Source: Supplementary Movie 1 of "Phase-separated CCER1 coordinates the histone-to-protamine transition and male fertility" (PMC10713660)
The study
The authors study CCER1, a glutamate-rich protein made only in the testis, using mutant mice, DNA from infertile men, and cultured human cells (HEK293T) made to produce tagged CCER1. One aim is to learn how the protein behaves inside cells.

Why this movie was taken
It follows tagged CCER1 over time in living HEK293T cells transfected with a plasmid for CCER1 fused to a green fluorescent protein (called GFP-CCER1 in the text, EGFP-CCER1 in the movie legend). Green reports the fusion protein; no other marker is described. No drug treatment is mentioned for this movie. Single panel. The first usable frame is almost black with no printed clock; the last reads 13:30:00, probably hours:minutes:seconds, but whether it counts from transfection or from the start of filming is not stated. Frame interval, scale and microscope settings are not given. No nuclear or cell-outline marker is described, so compartments cannot be named from a label.

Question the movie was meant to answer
How do the amount and distribution of the green CCER1 signal in a living cell behave over time?

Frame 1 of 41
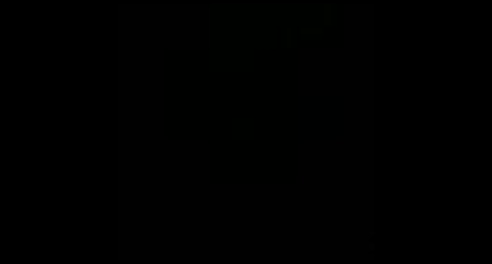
The HEK293T cells here hold almost no detectable EGFP-CCER1 yet: the field is essentially black, with no puncta and at most a trace one or two grey levels above background in one broad area. Because only the fusion protein is labelled, cells without it are invisible, so the darkness says nothing about how many are present or how healthy they are.

These human kidney-derived cells have been given a plasmid encoding CCER1, a glutamate-rich protein normally made only in the testis. To become visible, plasmid DNA must reach the nucleus and be transcribed, the mRNA translated in the cytoplasm, and the EGFP part folded and its chromophore matured, which generally takes hours after transfection. The cells are probably at an early step of that sequence, although a dark lead-in frame would look much the same.

The experiment asks what CCER1 does as it accumulates outside its usual germ-cell setting. It could stay dissolved, enter the nucleus, or gather into local concentrations. Highly acidic, low-complexity proteins can in other systems form liquid-like condensates, often above a threshold concentration, and would then show as rounded spots that grow or fuse; solid aggregates of overproduced protein are the main alternative. Nothing here yet separates these possibilities.

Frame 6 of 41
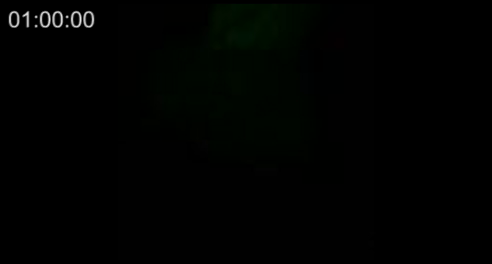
The HEK293T cells are now accumulating EGFP-CCER1: a faint signal is already present when the clock reads 00:00:00 and strengthens by 01:00:00, most clearly in the uppermost region, while the area below brightens less. Synthesis and chromophore maturation are therefore probably outpacing loss of the fusion protein. Because plasmid-driven EGFP usually takes hours to become visible, the clock probably starts with filming rather than transfection.

The difference between regions could mean neighbouring cells took up different amounts of plasmid, as is common in transient transfection, or that one cell holds more protein in one compartment; without outlines or a nuclear marker the two cannot be told apart. The brighter region looks mottled by one hour, possibly an early sign of uneven CCER1, but at this signal level compression could create such texture, so I would not call these condensates yet. The dark, clockless opening frame may be a lead-in and is a poor baseline.

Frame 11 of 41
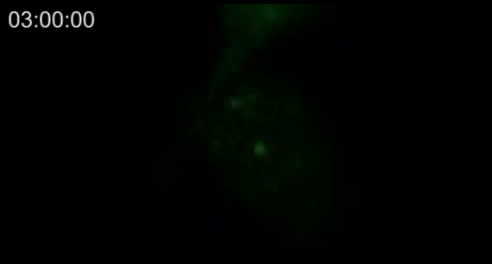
EGFP-CCER1 is now gathering into discrete spots while the fusion protein keeps accumulating. The lower region holds mainly diffuse signal with at most a vague spot at 01:30; by 02:00 it contains several distinct foci, and two prominent ones are still present at 03:00, the lower of them now brighter and apparently larger. The surrounding signal has also strengthened, so CCER1 is partitioning between concentrated foci and a dispersed pool.

This fits condensation once the local concentration passes a threshold, with growth by recruitment of new protein. Solid aggregates, or loading of an existing body or vesicle, would look similar, and no fusion is clear. Without a nuclear marker, the foci cannot be assigned to nucleus or cytoplasm.

The brighter upper region draws back, leaving a tapered extension toward the lower one, which lengthens. This favours two neighbouring cells with different expression levels over compartments of one. Bright spots also appear in the upper cell at 02:00, but its strong diffuse signal makes them harder to follow.

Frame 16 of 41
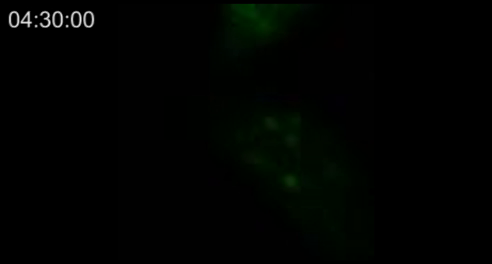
In the lower cell, CCER1 now occupies a small population of foci instead of two dominant ones. By 03:30 four or five spots stand out, and several remain at 04:30, while the diffuse pool does not clearly strengthen. New protein may be seeding extra sites or enlarging ones too faint to see earlier, although cell movement could also bring existing foci into focus.

The brightest focus can be followed throughout. It does not grow steadily and is dimmer at 04:30, so loss of protein or a shift in focal depth could explain it. A smaller companion beside it at 04:00 is no longer separate at 04:30, but without a matching gain in the bright focus I would not call this fusion.

The foci shift along with the cell body as it moves away from its neighbour, so they are probably carried with it. Most stay grouped in one part of the cell, possibly the nucleus or a perinuclear zone. The upper cell's extension has withdrawn by 03:30, and the gap between the cells widens, supporting two separate cells.

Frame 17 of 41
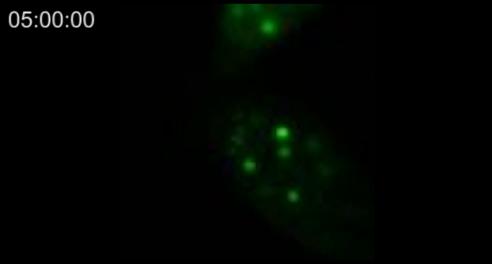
CCER1 in the lower cell is held in several compact, rounded foci that outlast the half hour. Four spots keep roughly the arrangement they had at 04:30, so they are probably the same bodies, displaced slightly with the cell. All look sharper at 05:00, and a distinct spot also stands out in the upper cell. Part of this is probably a return to focus: the lowest spot merely regains about the brightness it had at 04:00, so its dimming at 04:30 need not mean loss of CCER1. Focus alone is not enough, though, because the other three now exceed anything matched to them earlier and the diffuse signal also strengthens in both cells, so continued accumulation and recruitment are likely as well.

The uppermost of the four is now the brightest, replacing the lowest; different depths could add to this reversal, although unequal growth is a fair reading. Fainter foci lie toward the cell's margin, while the signal between spots stays weak, consistent with strong partitioning of CCER1 into the foci. Their roundness suits liquid-like condensates, but blur rounds small objects, and no fusion is seen to exclude solid aggregates.

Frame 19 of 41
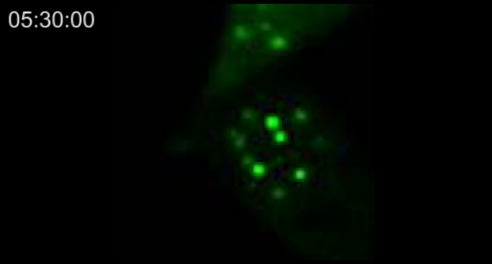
CCER1 in the lower cell is now concentrated in about ten foci within a rounded territory, with weak signal between them. The four main foci are brighter, especially the lower member of the central pair, and fainter ones are clearer around them. Continued recruitment of CCER1 is plausible, but the cell may also have moved into better focus. The pair lies closer together yet remains two bodies, so contact or fusion has not been shown.

If the four main foci are matched by their arrangement, the set has turned as well as shifted: the upper ones move one way while the left one moves the other. That suggests foci carried inside a rotating or reshaping compartment, possibly the nucleus, and the fainter foci I placed near the cell's margin may instead lie at that compartment's edge.

The upper cell has extended toward its neighbour again, showing three or more foci within a substantial diffuse pool. Its CCER1 is therefore also split between two pools.

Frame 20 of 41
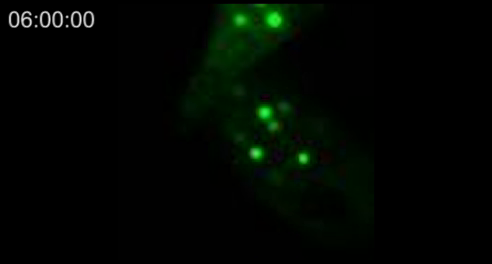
The CCER1 foci in the lower cell persist but do not coalesce. The central pair moves as a unit with nearly unchanged spacing, and although its lower member dims sharply, the upper one shows no matching gain, so material transfer or fusion is not supported. The two may lie at different depths without touching, or may be too viscous or solid to merge readily.

The whole set moves toward the upper cell, but the pair travels less far than the two lower foci, and these spread slightly apart. Simple rotation in the plane does not explain this; reshaping or rolling in depth fits better, and would also explain why several peripheral foci fade.

In the upper cell, two foci sharpen and brighten while shifting away from the lower cell, even as its diffuse, CCER1-containing extension reaches farther alongside its neighbour. The opposite brightness changes argue against a uniform focus shift; cell-specific depth changes are likely, with further recruitment possible in the upper cell.

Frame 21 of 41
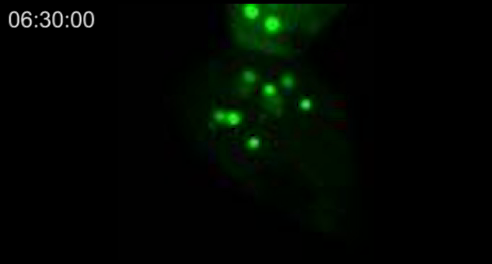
The lower cell has rearranged its CCER1 foci within half an hour, and the four-spot pattern I was following is no longer recognisable. About seven foci are now distinct, including several in its upper part where only faint ones were visible, so individual identities cannot be carried across this interval. Rolling or reshaping of the cell or an internal compartment, bringing deeper foci into focus, is the simplest explanation; new condensation is possible, but much of the increase is probably existing bodies coming into view.

Two unequal foci now lie side by side, joined by signal but with separate peaks. They could be touching and starting to fuse, or simply overlapping at different depths; only a later merger into one rounder, larger body would support liquid behaviour.

The upper cell has withdrawn its extension to a blunt edge, yet no dark gap opens: the lower cell and its foci have moved toward it, and the lower cell's faint margin now lies against that edge. The upper cell's two bright foci have come closer together and changed orientation, yet remain separate, with CCER1 still in a diffuse pool around them.

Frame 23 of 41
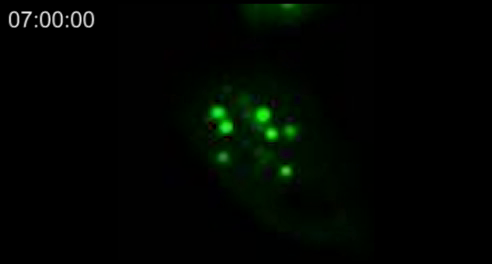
The lower cell has turned its CCER1 foci as a set, so the condensed pool persists while its orientation changes. All seven foci that were distinct at 06:30 find a counterpart now if the cluster turned clockwise by about 45 degrees while drifting away from the upper cell. A chance resemblance is possible, but the fit suggests bodies held in one shared territory that rotates, perhaps a nucleus, or rotation of the whole cell. On this matching, the touching pair of 06:30 is the close pair now at the same edge of the cluster, turned by a similar angle, with its members more clearly separated and nearly equal in brightness. The earlier joined signal was then probably overlap or brief contact, not committed fusion.

One focus is now larger and brighter than its neighbours. Its match at 06:30 was one of the dimmer ones, so better focus probably explains much of this, with continued recruitment possible. About seven bright foci and several fainter ones give no sign of widespread coalescence.

The gap between the cells has opened again. The upper cell has mostly left the field, so its missing signal reflects migration or retraction and says nothing about loss of CCER1.

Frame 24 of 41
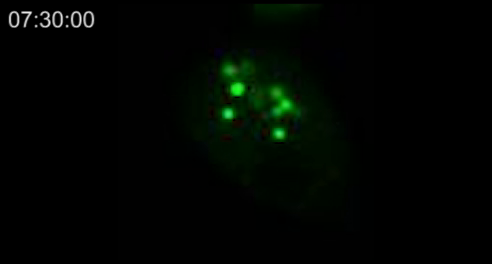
The lower cell appears to carry its CCER1 foci together, without clear coalescence, as its cluster turns and moves back toward the neighbouring cell. If the foci are matched by arrangement, those on the side of the former close pair travel farthest, those on the opposite side less, and the upper and lower ones shift sideways in opposite senses. This fits a roughly clockwise turn plus some compaction, as expected if the foci sit in a shared territory, possibly a rotating nucleus, rather than wandering independently.

The close pair survives as two bodies slightly farther apart, which further weakens the case for fusion. The focus I called largest at 07:00 probably corresponds to one that is now dimmer and blurrier, so its prominence was likely focal rather than growth.

On the other side, three foci crowd together, two joined by signal but still with separate peaks. Contact or overlap in depth are both possible; merger is not shown. Signal between foci remains weak, so CCER1 stays strongly partitioned.

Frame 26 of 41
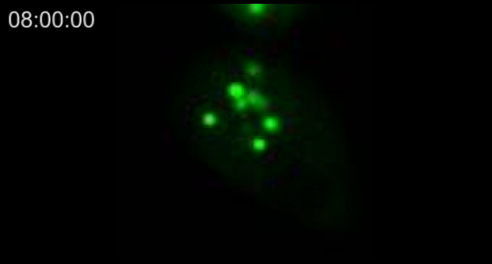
The lower cell still concentrates CCER1 in about seven or eight foci, but their arrangement has changed again, so I can match individual bodies only tentatively. The crowded trio of 07:30 is no longer recognisable. A rounder, slightly larger focus now lies on that side of the cluster and could be two of its members merged. Separation, with one moving out of focus, is equally possible, and the similar total count gives no independent sign of fusion.

Elsewhere, a smaller focus now adjoins the brightest one, joined by signal but with its own peak, so contact or overlap in depth remains open. One focus has moved outward while others have moved inward, which a flat clockwise turn alone does not explain. Rolling, reshaping or some independent motion must contribute.

The upper cell has moved back into view with a bright focus inside its diffuse signal, supporting my earlier reading that its disappearance was movement rather than loss of CCER1.

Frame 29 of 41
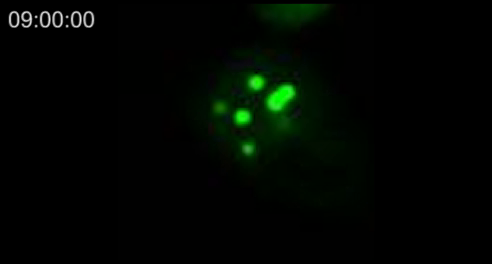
Two of the lower cell's CCER1 foci have come together into one elongated body, the best fusion candidate so far. Matching by arrangement, these are probably the two dim foci on the side away from the isolated left focus, which stood apart at 08:30 and by 09:00 form a bright rod without a clear gap. Liquid-like bodies would be expected to relax this shape toward a larger sphere. A rod that keeps its shape would suggest adhesion or slow, viscous material, and overlap in depth is still possible because bright signal can hide a gap.

By the same matching, the focus that adjoined the brightest one at 08:00 becomes its equal in brightness at 08:30, and the two then separate by 09:00. Close contact therefore does not commit these bodies to merging.

The remaining foci shift as in a clockwise turn, with strong brightness changes that suggest rolling in depth. The upper cell has moved partly out of view, so its missing focus need not mean dissolution.

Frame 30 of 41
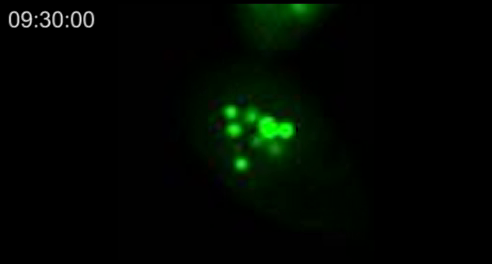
Two CCER1 bodies in the lower cell are in contact or overlapping: a larger, lobed one and a smaller round one, joined by a bright neck. If these are the two ends of the 09:00 rod, it has turned clockwise and regained a waist instead of relaxing into a sphere, which weakens my fusion reading and favours adhesion, slow viscous merging or overlap in depth. Alternatively, the rod shortened into the larger body and another focus docked beside it, as expected for coalescing liquid. The larger body's off-centre lobe suggests more than one focus contributes to it, but saturated signal hides any internal boundary.

The other foci stay separate. They shift away from the upper cell and crowd closer together, the upper ones moving farther than the lowest, so compaction or rolling accompanies the drift. Fainter foci near the joined pair probably lie at other depths.

The upper cell has edged back into view with a bright focus at its visible margin, so its condensed CCER1 persisted.

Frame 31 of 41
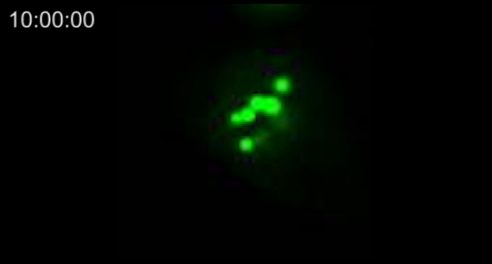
The lower cell's CCER1 foci have crowded into a chain of four: a large two-lobed body nearly touches a smaller joined pair, while two round foci remain apart at either side. Roughly six bright peaks were present before and six remain, so this looks like more contact or overlap in depth, without clear net coalescence.

Matching by arrangement is tentative. The two left foci, separate at 09:30, probably form the smaller pair, and the dim focus beside the large body may now be its second lobe. The small round focus joined to that body at 09:30 would then be the isolated one nearest the upper cell, meaning it detached. Alternatively, the 09:30 pair drew closer together and the isolated focus came from another depth, which would better suit slow, viscous fusion.

Most of the cluster shifts toward the upper cell while its pattern changes, and the fainter foci are now only a blurred haze, which fits rolling or reshaping. The upper cell has largely left view.

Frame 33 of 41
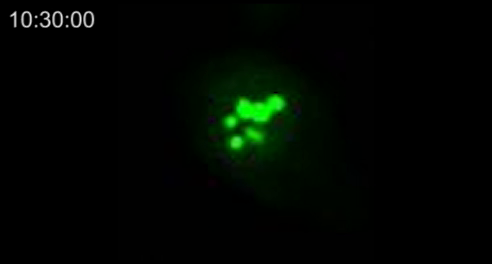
CCER1 bodies in the lower cell have crowded into a lobed chain, the most extensive contact so far. Matched by arrangement, the isolated focus nearest the upper cell has closed its gap and joined the large two-lobed body through a bright neck. The smaller pair has split: its outer member is now a separate round focus, while the inner one has probably been taken into the chain's nearest lobe, which is now irregular and notched.

That makes this lobe a fusion candidate, but three lobes remain distinct and saturation hides any boundary within them. Sticky adhesion, slow viscous merging or overlap in depth all fit. Rapid relaxation into a sphere is not seen.

The joining focus moves much farther than the low round one, which narrows the cluster and fits continued compaction or rolling. A dim rod appears where there was only haze beside that low focus, supporting my reading that bodies there lay out of focus, although new recruitment is possible. The upper cell has almost completely left view.

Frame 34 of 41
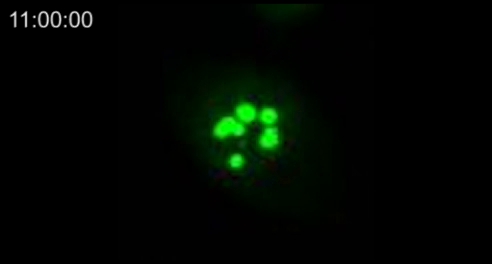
The lower cell's chain of CCER1 bodies has loosened into an open ring, so much of the contact at 10:30 was reversible adhesion or overlap in depth rather than completed fusion. Four bodies still adjoin end to end, but dimmer bridges have replaced the chain's bright necks, and blur could supply some of that remaining link. The low round focus has moved away from the rest, reversing the compaction I described. Rolling or reshaping of the cell, or of a compartment holding the bodies, could open the chain this way. It would also spread bodies that had been stacked in depth, which may explain why the bright material covers roughly a fifth to a third more area than half an hour ago, though recruitment could contribute.

One body is now large, smooth and round. By position it may be the notched lobe, which would then have relaxed into a sphere within half an hour, as a viscous liquid could. Rotation or a change of focus could also hide the notch, so this supports liquid behaviour without proving it. A curved body and a two-lobed one remain irregular, so any fusion is incomplete. The dim rod may have become the two-lobed body or left focus.

The upper cell's diffuse CCER1 edges back into view.

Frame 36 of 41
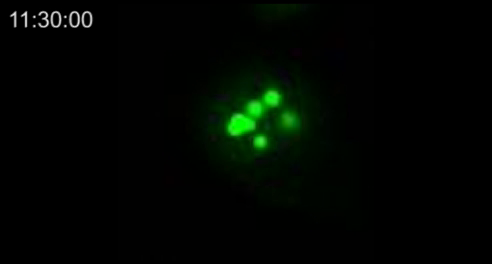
The lower cell has carried its CCER1 bodies toward the upper cell, largely as a set. Five bodies can be matched by arrangement to the ring at 11:00, and the upper and left ones shift less than those below and nearest the former two-lobed body, as in a counterclockwise turn. This reverses the earlier clockwise drift, so cell or compartment reshaping probably moves the set back and forth.

The best sign of slow coalescence is the curved body, whose indentation has filled to leave a compact wedge. Its components could be merging as a viscous material, though a changed viewing angle would look similar, and it is still far from spherical. The matched round body looks smaller and dimmer, so its apparent size at 11:00 was probably partly focal, weakening my suggestion that it had relaxed after fusion. The wedge shows no clear gain in area to suggest that it absorbed this body's material.

The former two-lobed body is now a dim blur while its neighbours stay sharp, which suggests movement out of focus more than dissolution.

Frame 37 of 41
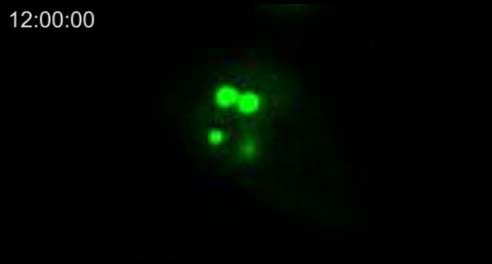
CCER1 in the lower cell now sits in fewer, larger, rounder bodies, the strongest sign so far of liquid-like coalescence. The bodies keep their order if the cluster turned clockwise by roughly 60 degrees while shifting sideways. On that matching, the wedge has become one smooth, round body, and the two round bodies beside it have merged into the other, which is about as large as their combined volume would predict. Surface tension in a viscous condensate would produce both changes within half an hour, whereas rigid aggregates should stay irregular.

The alternative is that the wedge split in two while the round pair rolled out of focus. That is less likely, because the two large bodies together cover about 60 percent more area than the wedge did, so the wedge would have had to hide much of its material in depth. The half-hour gap and saturated signal still prevent proof, but my earlier leaning toward reversible adhesion now looks too strong. The two large bodies touch through a bright neck without having merged. The small round body persists, as does a dim, blurred one that is probably out of focus, so wholesale dissolution is unlikely.

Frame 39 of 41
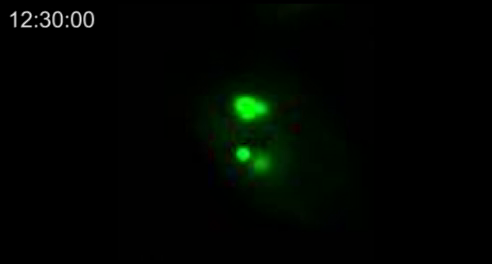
The two large CCER1 bodies in the lower cell are now pressed together or overlapping, and may be starting to merge. The bright neck is gone, leaving one lobed body with a smaller, dimmer bulge on one side. The whole outline covers about 30 percent less area than the two bodies did together, and is only about a tenth smaller than a single sphere of their combined volume would be. Substantial merging is therefore possible, but the uneven outline shows that it is not complete, as slow, viscous coalescence would leave it.

Rolling could explain much of it, though, because partial overlap in depth would give a similar area. The two lower bodies draw closer in the same direction by a similar proportion, while the distance between the upper and lower groups increases slightly. Such narrowing along one axis is expected if the set turns in depth or its compartment reshapes, which would place one large body partly behind the other. The bulge's dimness fits that too.

The small round body and the blurred one both persist without merging, so the condensed CCER1 pool remains stable.

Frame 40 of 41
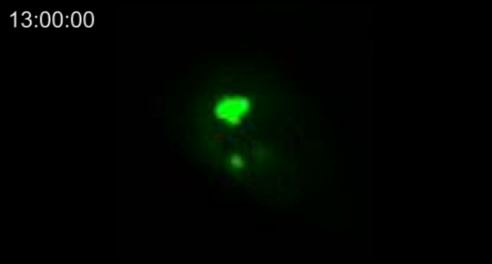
The two large CCER1 bodies in the lower cell now form one continuous, wedge-like body, so slow coalescence is more plausible than at 12:30. The dimmer side bulge is no longer distinct: the combined body is almost uniformly bright, with a flattened upper side and a small projection facing the lower bodies. Its bright area has grown by roughly 10 to 20 percent, to about what a single body holding both volumes would show. It has not relaxed into a sphere, though, which suggests viscous or partly gel-like material, and saturation could still hide a boundary between two adhering bodies.

The set also turns roughly counterclockwise: the large body shifts one way while the blurred body moves up past the small round one. Both lower bodies dim together, the blurred one almost to nothing. Rolling or tilting in depth could do this, and the blurred body spreads as it fades, as defocus predicts. The small round body, however, becomes dimmer without widening while the large body gains bright area. Loss of its CCER1 to the dilute pool and uptake by the larger body, as in ripening, is therefore a real alternative, although optical sectioning could also dim a body leaving the focal plane.

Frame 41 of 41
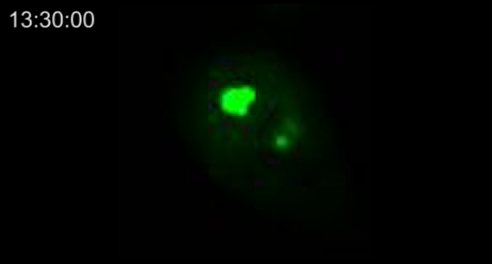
The lower cell turns its CCER1 bodies counterclockwise as a set, by roughly 40 degrees in half an hour. The line from the large body to the small round one and the line between the two lower bodies turn by similar amounts, and the large body's projection swings the same way. Shared turning fits bodies held in one rotating compartment, possibly the nucleus, or rotation of the whole cell. Changed spacing suggests some tilt or reshaping too.

The large body stays in one piece and its bright area grows again, by roughly 10 to 25 percent, through recruitment, a changed viewing angle or better focus. It keeps a lobe and projection with a notch between them. Its main part is rounder, yet slow relaxation argues for viscous or partly gel-like CCER1, or for bodies stuck together. The blurred body reappears slightly more clearly, weakening dissolution as the cause of its dimming, but the small round one stays far dimmer than at 12:30, so transfer of its CCER1 to the large body remains possible.

Over the movie, dispersed CCER1 accumulated, formed many foci, and ended in fewer, larger visible bodies. Condensation with slow coalescence fits best, but fusion remains unproven.

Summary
HEK293T cells make EGFP-CCER1 from the transfected plasmid, and the protein separates into a weak dispersed pool and bright, compact bodies. Signal was barely above background in the clockless opening frame, faint and diffuse at 00:00 and stronger by 01:00. In the lower cell, distinct foci appeared between 01:30 and 02:00, probably once local CCER1 passed a threshold, and brightened strongly between 04:30 and 05:30. About ten were visible at 05:30, and seven or eight at 08:00. They stayed in one part of the cell and often shifted or turned together, probably carried by a moving compartment or the whole cell. Many contacts reversed or were overlap in depth. By 11:00 five larger bodies formed an open ring, by 12:00 two large round bodies dominated, and from 13:00 to 13:30 one large, irregular body remained beside two dim ones. Condensation followed by slow coalescence fits best. The upper cell also formed foci within a stronger diffuse pool, but repeatedly left view.

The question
Partly answered. Visible CCER1 rises from almost nothing (frames 1 and 6), and its distribution changes from diffuse to punctate (frame 11). It then goes from many small foci (frames 19 and 26) to fewer, larger bodies (frames 34, 37 and 41). That sequence is clear for one cell. The total amount is not, because bright bodies saturate from 09:00, focal depth changes and only one partner cell is partly in view. Fusion is best supported in frames 36 to 37 and 39 to 41. From 11:30 on, the combined volume estimated from the bright outlines stays within about a quarter while five bodies become three, as coalescence predicts. The shrinkage between 11:00 and 11:30 comes without clear fusion and is probably focal. Half-hour gaps and rolling leave overlap or adhesion possible. The movie cannot prove liquid behaviour or name the compartment. The study's companion movie helps with the material: CCER1 bodies in other cells vanish after 10% 1,6-hexanediol while the diffuse signal remains, which argues against an inert solid aggregate, although hexanediol has broad side effects (PMC7948595).

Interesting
First, the foci occupy a limited territory within a fainter, larger cell-shaped signal and turn as a set, by about 45 degrees clockwise between 06:30 and 07:00 and about 40 degrees the other way between 13:00 and 13:30. They may sit in a rotating nucleus. I am moderately confident of shared turning, less so of the nucleus. A DNA dye with three-dimensional imaging every minute would test it.

Second, the final body keeps a projection for at least half an hour while its bright area grows and a small neighbour dims without broadening. CCER1 may be viscous or gel-like, or bodies may only adhere, and material may also pass from small bodies to large through the dilute pool. In simulations of nucleoli, chromatin hinders droplet coalescence (PMC8613291), so surroundings could slow merging too, if these bodies are nuclear. My confidence is low to moderate. Unsaturated fast imaging, photobleaching recovery at early and late times, and half-body bleaching would distinguish these.

Third, at 05:30 the upper cell's diffuse signal is three to four times the lower cell's, yet it shows no more foci in the part in view. A single fixed threshold predicts similar dilute levels. In condensates built from several components that buffering fails (PMC8289413), so a partner molecule, modification or compartment may matter. My confidence is low, because cell thickness and focus differ. Confocal measurement of dilute and condensed CCER1 across many cells and plasmid doses would test it.

